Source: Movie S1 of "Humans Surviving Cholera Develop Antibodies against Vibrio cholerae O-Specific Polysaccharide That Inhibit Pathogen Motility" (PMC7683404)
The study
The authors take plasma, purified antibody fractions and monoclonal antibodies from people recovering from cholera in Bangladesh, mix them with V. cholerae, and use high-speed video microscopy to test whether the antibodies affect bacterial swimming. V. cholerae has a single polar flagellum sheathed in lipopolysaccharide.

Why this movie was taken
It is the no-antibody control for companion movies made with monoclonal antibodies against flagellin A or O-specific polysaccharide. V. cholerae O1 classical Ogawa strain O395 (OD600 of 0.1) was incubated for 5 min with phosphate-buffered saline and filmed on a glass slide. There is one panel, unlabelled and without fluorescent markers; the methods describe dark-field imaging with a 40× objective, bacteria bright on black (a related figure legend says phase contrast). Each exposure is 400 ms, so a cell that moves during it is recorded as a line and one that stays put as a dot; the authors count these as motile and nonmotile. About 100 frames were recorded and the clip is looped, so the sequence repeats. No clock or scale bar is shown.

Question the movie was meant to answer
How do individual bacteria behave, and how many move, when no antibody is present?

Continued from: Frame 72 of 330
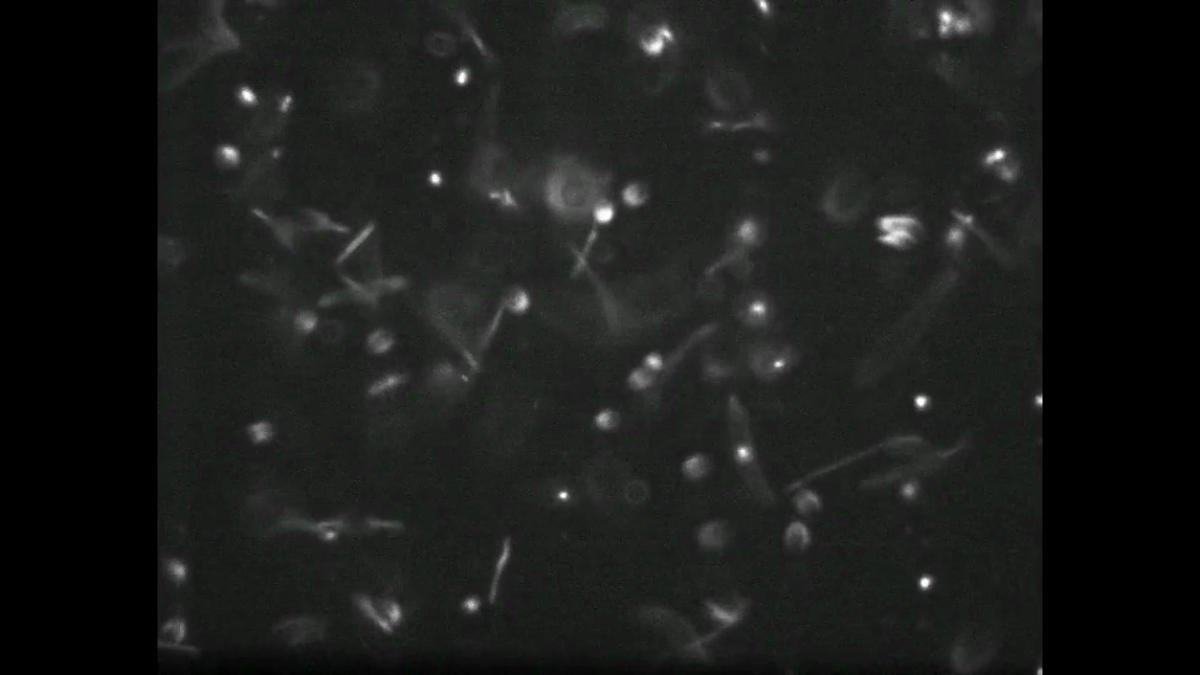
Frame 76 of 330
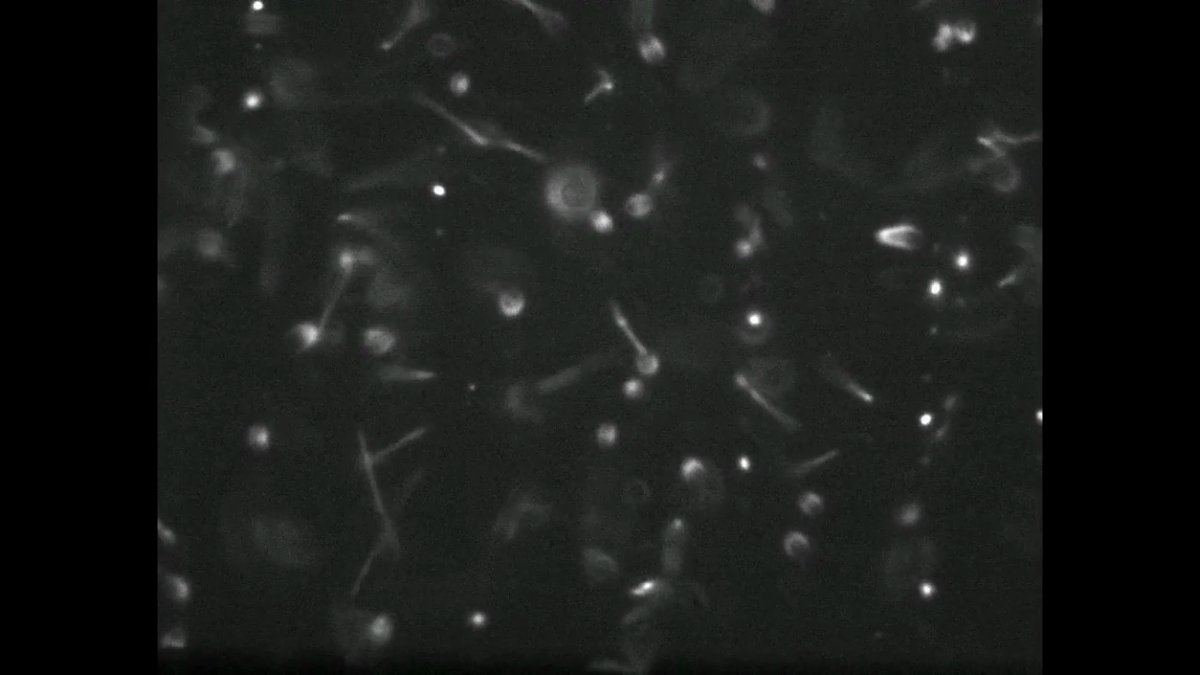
The swimmers keep reversing, and some reverse often enough to cover much path while gaining little ground. Just below the nonmotile cell beside the large ring, short kinked tracks recurred in each exposure, changing shape every time, and were gone by the current frame. That weakens my reading of the X there as two chance crossings: one swimmer turning back repeatedly may have lingered, though a succession of cells is possible. The left group likewise drew a ladder-like zigzag, then a four-armed star and a smaller tangle. Elsewhere long runs continue, including a branched track at lower left, so drive is not failing.

The bright rod lost its stacked bands at once and is a wedge again, narrow and bright at one end and broad at the other. A long cell with one end nearer focus would look like this, and the swimmer tracks that touched its broad end came and went without shifting it. It drifts slowly and does not swim. The new central pair has loosened slightly, and no clump is growing.

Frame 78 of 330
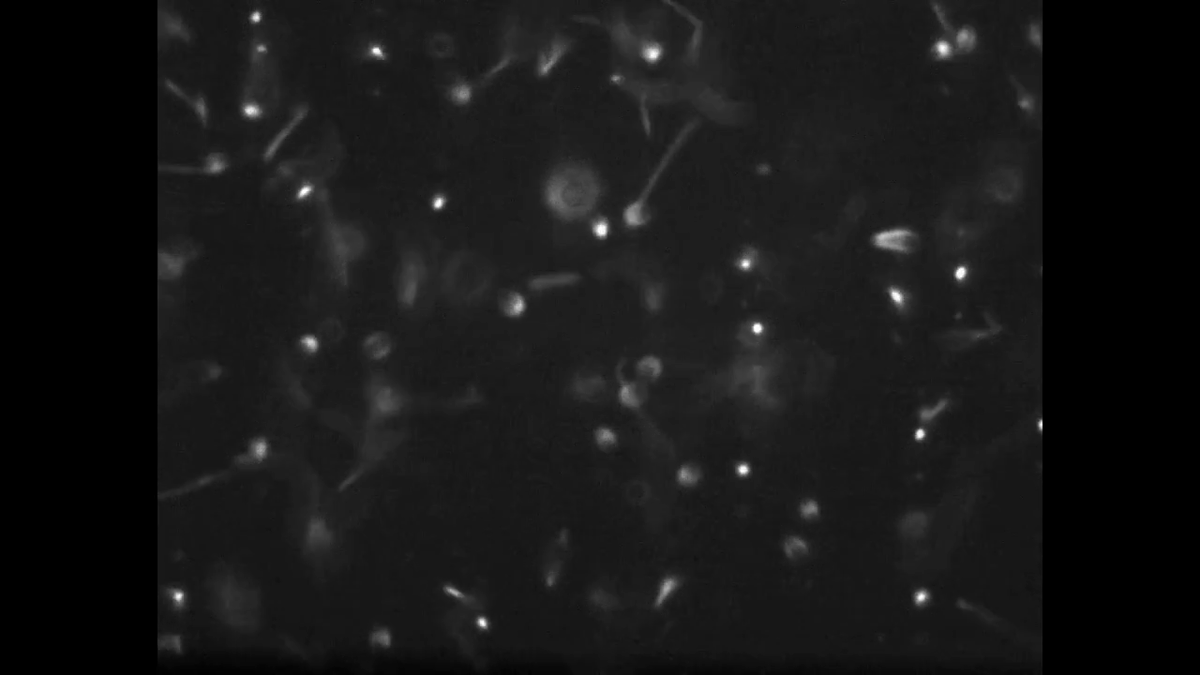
The swimmers still run and turn, and at least two may be lingering by reversing repeatedly. Above and to the right of the large ring, a small kinked track became a Y at nearly the same spot in the next exposure, then was gone. Near the bottom, a short bright streak became a branched star and then a short tapered streak; one cell backing up and reorienting could draw each series, though successive cells could too. Tracks that met nonmotile cells in the left group and the central pair vanished while those cells stayed, so passing swimmers explain them best.

The bright rod keeps its narrow end on the same side through every exposure while it slowly drifts, as a tilted, unpropelled long cell would; nothing shows it held at one pole. Below it, a sharp dot blurred and a sharp one then appeared several body lengths away, while its neighbour merely drifted: either one cell moved off or another replaced it. The new central pair stays close without moving as one unit, and no clump is growing.

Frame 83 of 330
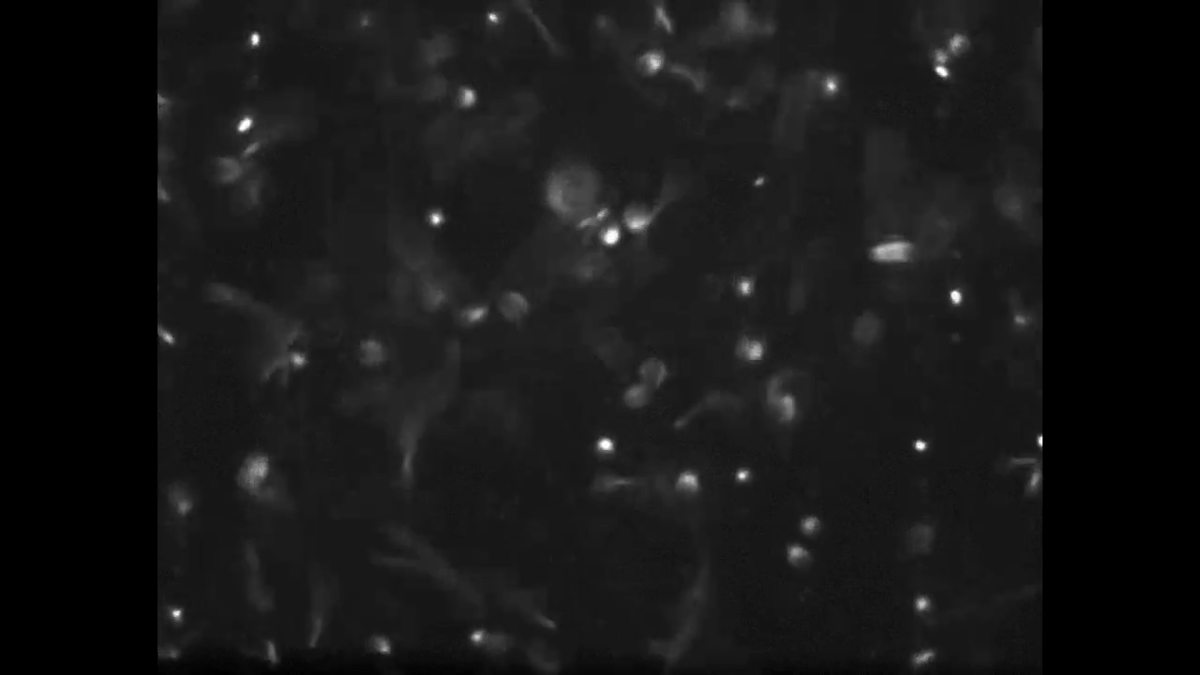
The swimmers keep their drive and still reorient often. In the left group a three-armed Y appeared, then a hazier fan close by, then a branched track below reaching a nonmotile cell. One swimmer reversing and flicking as it changed depth could draw that series, though separate cells could too. The long track that touched the cell right of the large ring vanished within one exposure and left that cell behind, so a swimmer probably passed it.

The bright rod twice had a downward arm at its broad end, but the exposure between showed none and the rod kept its place and length, so these were probably swimmers passing beside it. Its wedge has meanwhile evened out into a compact bar, as expected if the long cell levelled so that both ends lie at a similar depth. It drifts more slowly than its neighbours, perhaps because it lies in a slower layer.

Bright cells that briefly gathered at upper left separated again. The central pair stays close, both members now similarly blurred with overlapping rims, which leaves loose attachment open; no clump is growing.

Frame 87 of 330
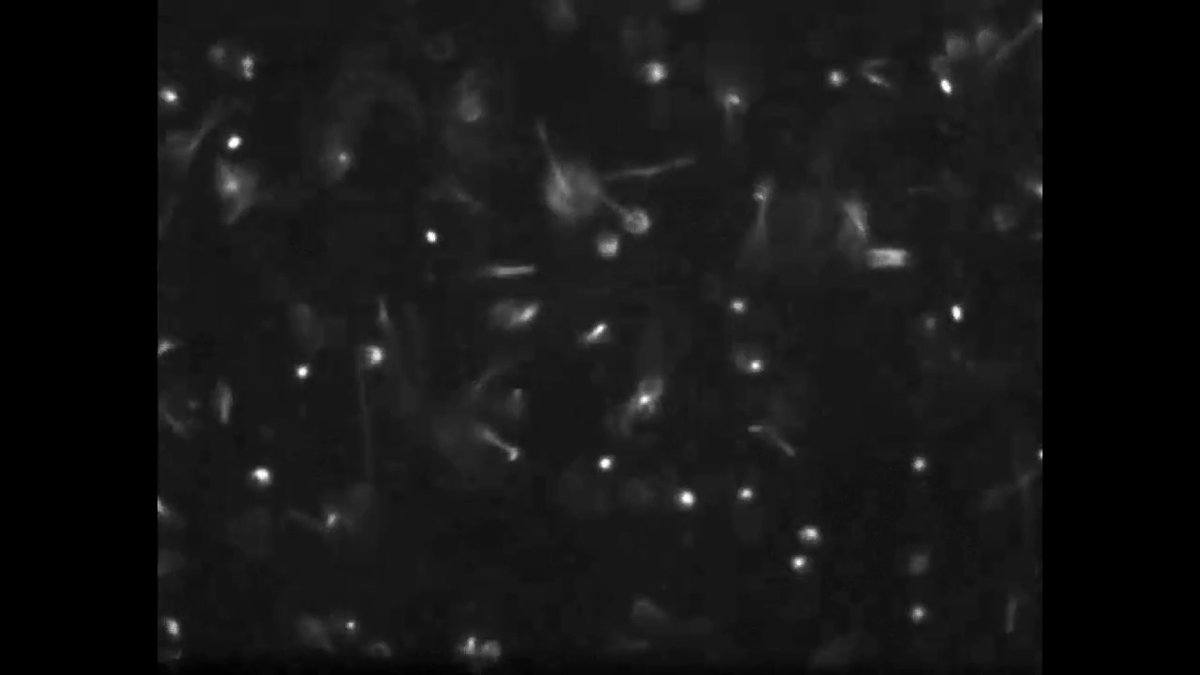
Swimming remains strong, and some cells are again probably spending their drive on repeated reversals. At lower left, a multi-cornered zigzag became a branched track at nearly the same place in the next exposure. One cell backing up and reorienting fits, though successive cells could draw both. Tracks also recurred around the blurred cell below the large ring in several exposures, while long runs crossed the ring in the current one.

The bright rod held its compact bar shape and orientation throughout, drifting less than its neighbours. The small spot, broken arc and fan beside it changed every time, so they were probably visiting swimmers, while the rod remains a single long cell lying out of focus.

The nonmotile cells still change depth separately: the pair beside the large ring blurred, while a curved shape right of centre faded away. A bright track overlies the central pair, so I cannot judge its attachment. No clump is growing.

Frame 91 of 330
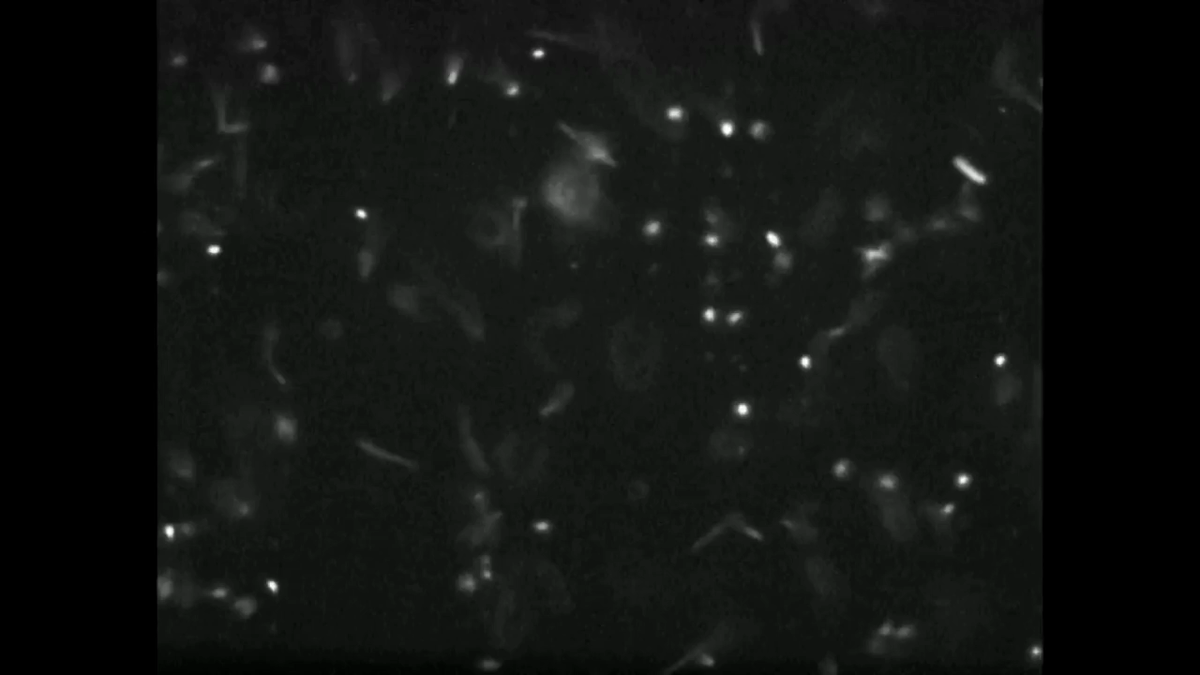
The living sequence effectively ends at the last exposure before the current one, with the bacteria still swimming. In the current frame every drifting cell changes place at once and the bright rod jumps back to its opening position and sharpness, while the large fixed ring stays put. That is the clip restarting, not a surge of flow, so later frames should not count as new behaviour.

Over the 90 distinct exposures, at least 36 s of exposure time, swimming in buffer showed no lasting decline and no clump grew; distinct tracks were if anything more frequent in the second half, although the picture was also brighter then. Just before the restart, an M-shaped track appeared beside a right-hand drifter and was gone in the next exposure, as repeated reversals by one swimmer would draw.

The bright rod kept drifting slowly after the tracks touching it vanished, which supports visiting swimmers. One end then notched open with no track there, probably that end tilting farther from focus. The central pair, now superimposed as one blurred shape, could be cells at different depths, so its attachment is unresolved.

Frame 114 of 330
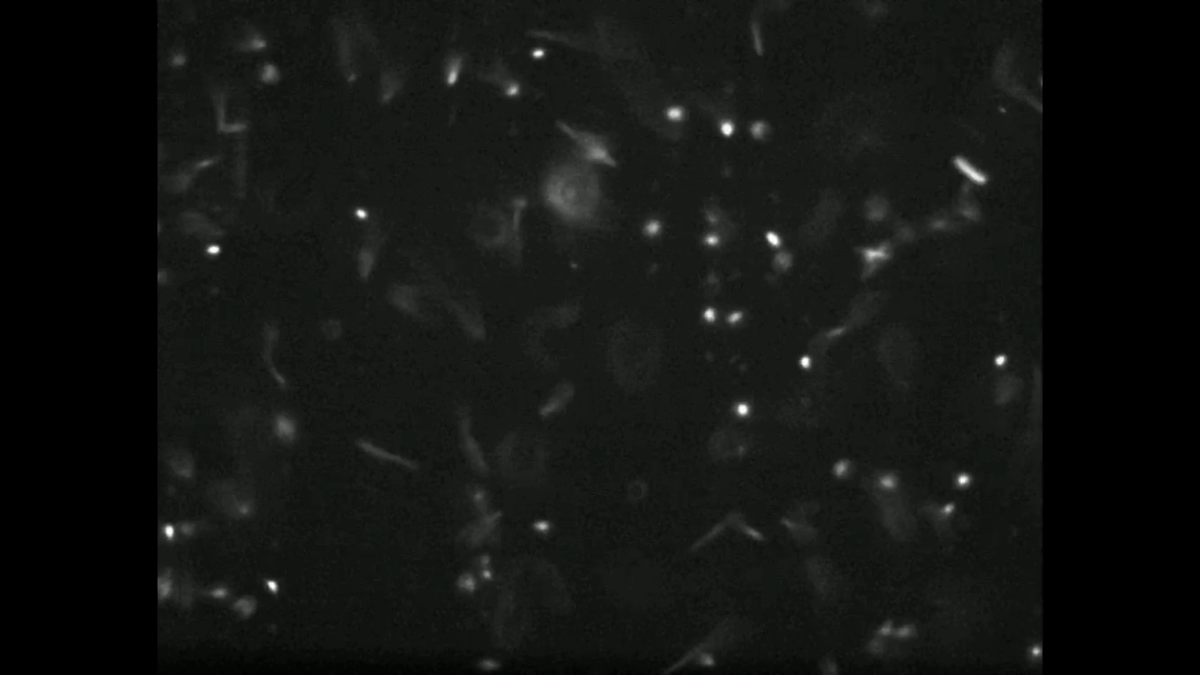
The bacteria did nothing new here: the same exposure is held throughout, so this stretch says nothing about a change in motility. The L-shaped track at upper left, the curved track below it and the wide V near the bottom all keep their exact shape and place, whereas earlier nearly every swimmer's track was replaced at the next exposure.

Real paralysis would look different. A line exists only because a cell travelled during the exposure, so stopped swimmers would appear as dots or short rods, not as preserved tracks. They would also still drift and tumble, as the nonmotile cells did before, yet even those are now motionless.

This refines my last note: the clip has returned to its opening picture but so far is holding it rather than replaying the swimming. The picture still shows a mixture of swimmers and nonmotile cells in buffer, but it counts as one sample, however long it stays up.

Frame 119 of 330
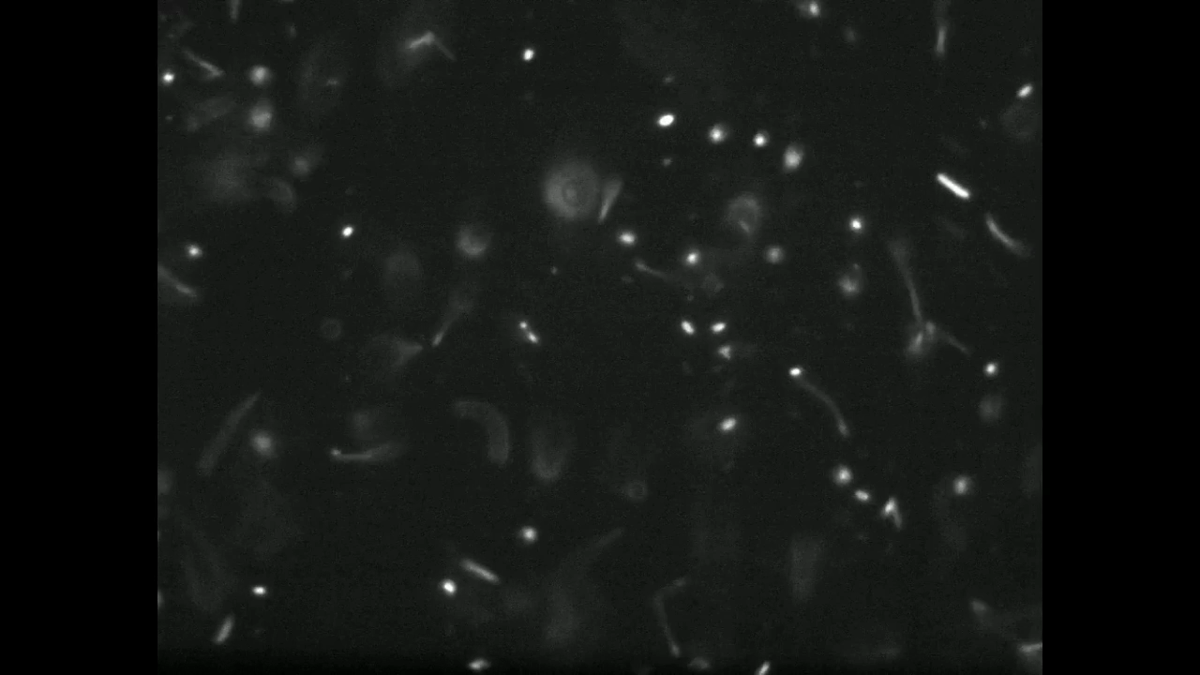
The bacteria are swimming on screen again, but in the same exposures as at the start, including the L-shaped track beside the bright rod. The hold has given way to a replay, so this adds no new evidence on motility.

The second viewing does sharpen two points. Below the rod, several tracks had near right-angle corners or side branches, ending in a three-armed one. Each lasted one exposure, as repeated reversals and flicks would draw, although one swimmer or several could be responsible.

Right of the large ring, a sharp cell blurred into a ring over a few exposures while a blurred cell farther right became sharp. A focus shift alone would not easily explain both, so cells were already moving separately in depth. The blurring cell also moved against the general drift, perhaps in a layer with different flow or by weak swimming. No clump formed.

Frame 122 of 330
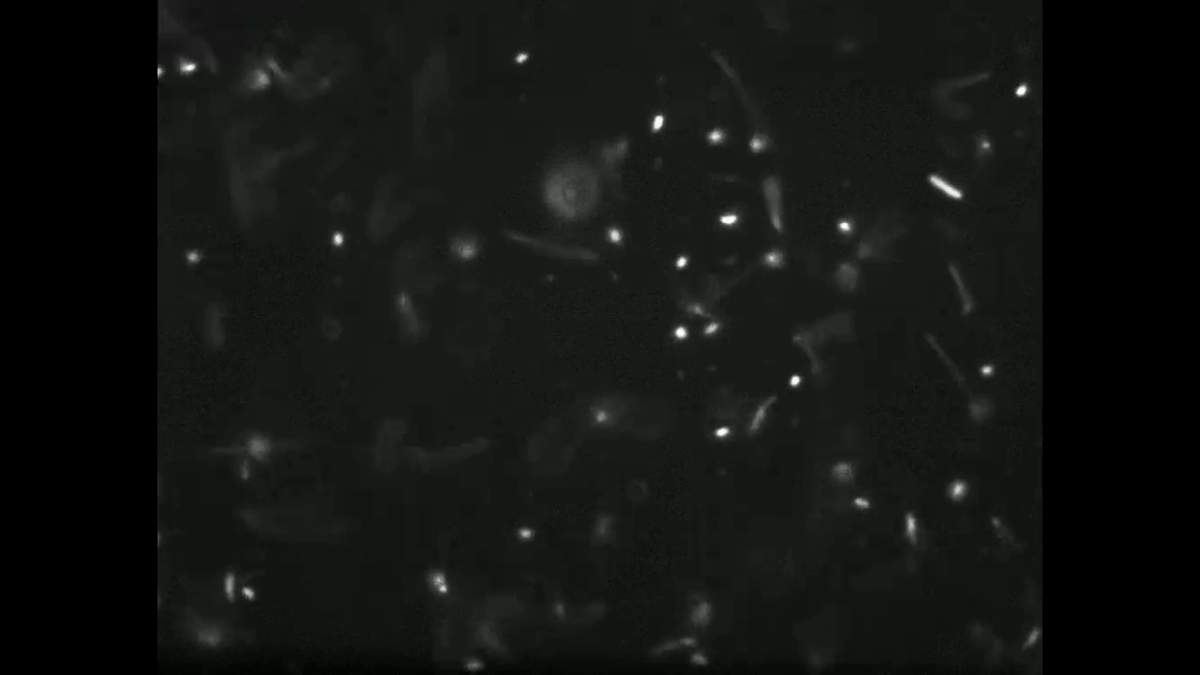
Not every line here is a fast swimmer: two cells probably moved slowly, by weak swimming or by drifting while tilted. A tapered streak beside the large ring lasted through all the exposures, creeping toward the top and blurring. Right of it, a bright spot gave way to a similar streak that then shifted the opposite way. Opposite directions argue against shared flow, and a sharp end with a blurred one suggests a cell tilted or moving through depth. A single line therefore need not show full drive. Elsewhere, bent and straight tracks still turned over each time.

These are again exposures from early in the first pass, so they refine the reading of that population without adding time. Nearby, the broad ring shrank to a dot and then a short bright rod, as I described before. A sharp cell above it turned nearly upright, and one of the close central pair became compact, as expected of free Brownian rotation. The pair recruited no others.

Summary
Each Vibrio cholerae cell swims by rotating its single sheathed polar flagellum, which in this species is known to be powered by sodium ions. Cells whose flagellum is missing or idle are moved only by flow and Brownian motion. Both kinds shared this buffer from the start. From frames 1 to 90, swimmers drew straight, curved or sharply bent tracks several body lengths long, nearly all replaced at each exposure. Visible tracks thinned around frame 27 but were plentiful again by 43, so motility had not failed; they were most frequent around frames 67-82, when the picture was also brighter. Many-cornered tracks stood out at frames 53-87, probably from repeated reversals.

The nonmotile cells drifted, tumbled and changed depth separately throughout, and their shared drift briefly turned toward the top around frames 22-32. Cells that came together by frame 27 separated by 43-63, including the central pair; one of that pair later lay beside a different cell, so contacts were passing. No clump grew. At frame 91 the clip restarted, held its opening exposure until 114, then replayed, and the cycle repeats to the end. Only 90 exposures are distinct.

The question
In buffer without antibody, individual V. cholerae swim freely and reorient often, alongside many nonmotile cells that remain mostly separate. Frames 1, 43, 72 and 87 show the mixture clearly, and swimming has no lasting decline over roughly 36 s of exposure time.

The movie answers how cells behave clearly, but how many move only partly. An exposure holds on average about 33 persistent dots and about 27 short-lived shapes, some 8 of them distinct elongated tracks, so motile and nonmotile cells are both common. These are not a true motile fraction: swimmers along the optical axis can look like dots, one path can break into pieces, defocused swimmers can be missed, and slowly moving or tilted cells can look like lines (frame 122). Counted the same way, the anti-flagellin companion has about 16 distinct tracks per exposure and the anti-OSP one fewer than one. The near-absence of tracks with anti-OSP is therefore not a feature of the untreated cells, but single movies cannot give the size of either antibody's effect.

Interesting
1. Swimmers often drew corners, narrow Vs and zigzags within 400 ms (frames 6, 63, 72, 83). They probably reverse and flick, sometimes lingering locally. Tracked V. cholerae O395-NT does this, with flicks near a right angle and mean forward and backward runs of about 0.6 and 0.17 s [PMC8478464]. One turn per exposure is then expected, but several corners need shorter runs than average or crossing paths. I am moderately confident. Millisecond imaging with a labelled flagellum, compared with a mutant locked in one rotation direction, would test this.

2. Many nonmotile cells drift freely rather than sticking to glass (frames 6-27): besides sharing a drift, each wanders independently, spreading with time as diffusion predicts. They may have lost flagella in handling or have idle motors. I am confident about the drift, not its cause. Flagellar staining, gentler handling and following single cells for recovery could separate these.

3. The right-hand object that became a wedge, bands and bar (frames 43, 72, 87) is the opening bright rod, followed without a break as it drifted. It is about three times as long as a typical dot. Tilting and leaving focus probably made its wedge and bar shapes, and passing swimmers its brief bands and arms; I am confident of its identity and fairly confident of this reading. It might be an undivided or filamentous cell; membrane and DNA staining with three-dimensional tracking would tell.

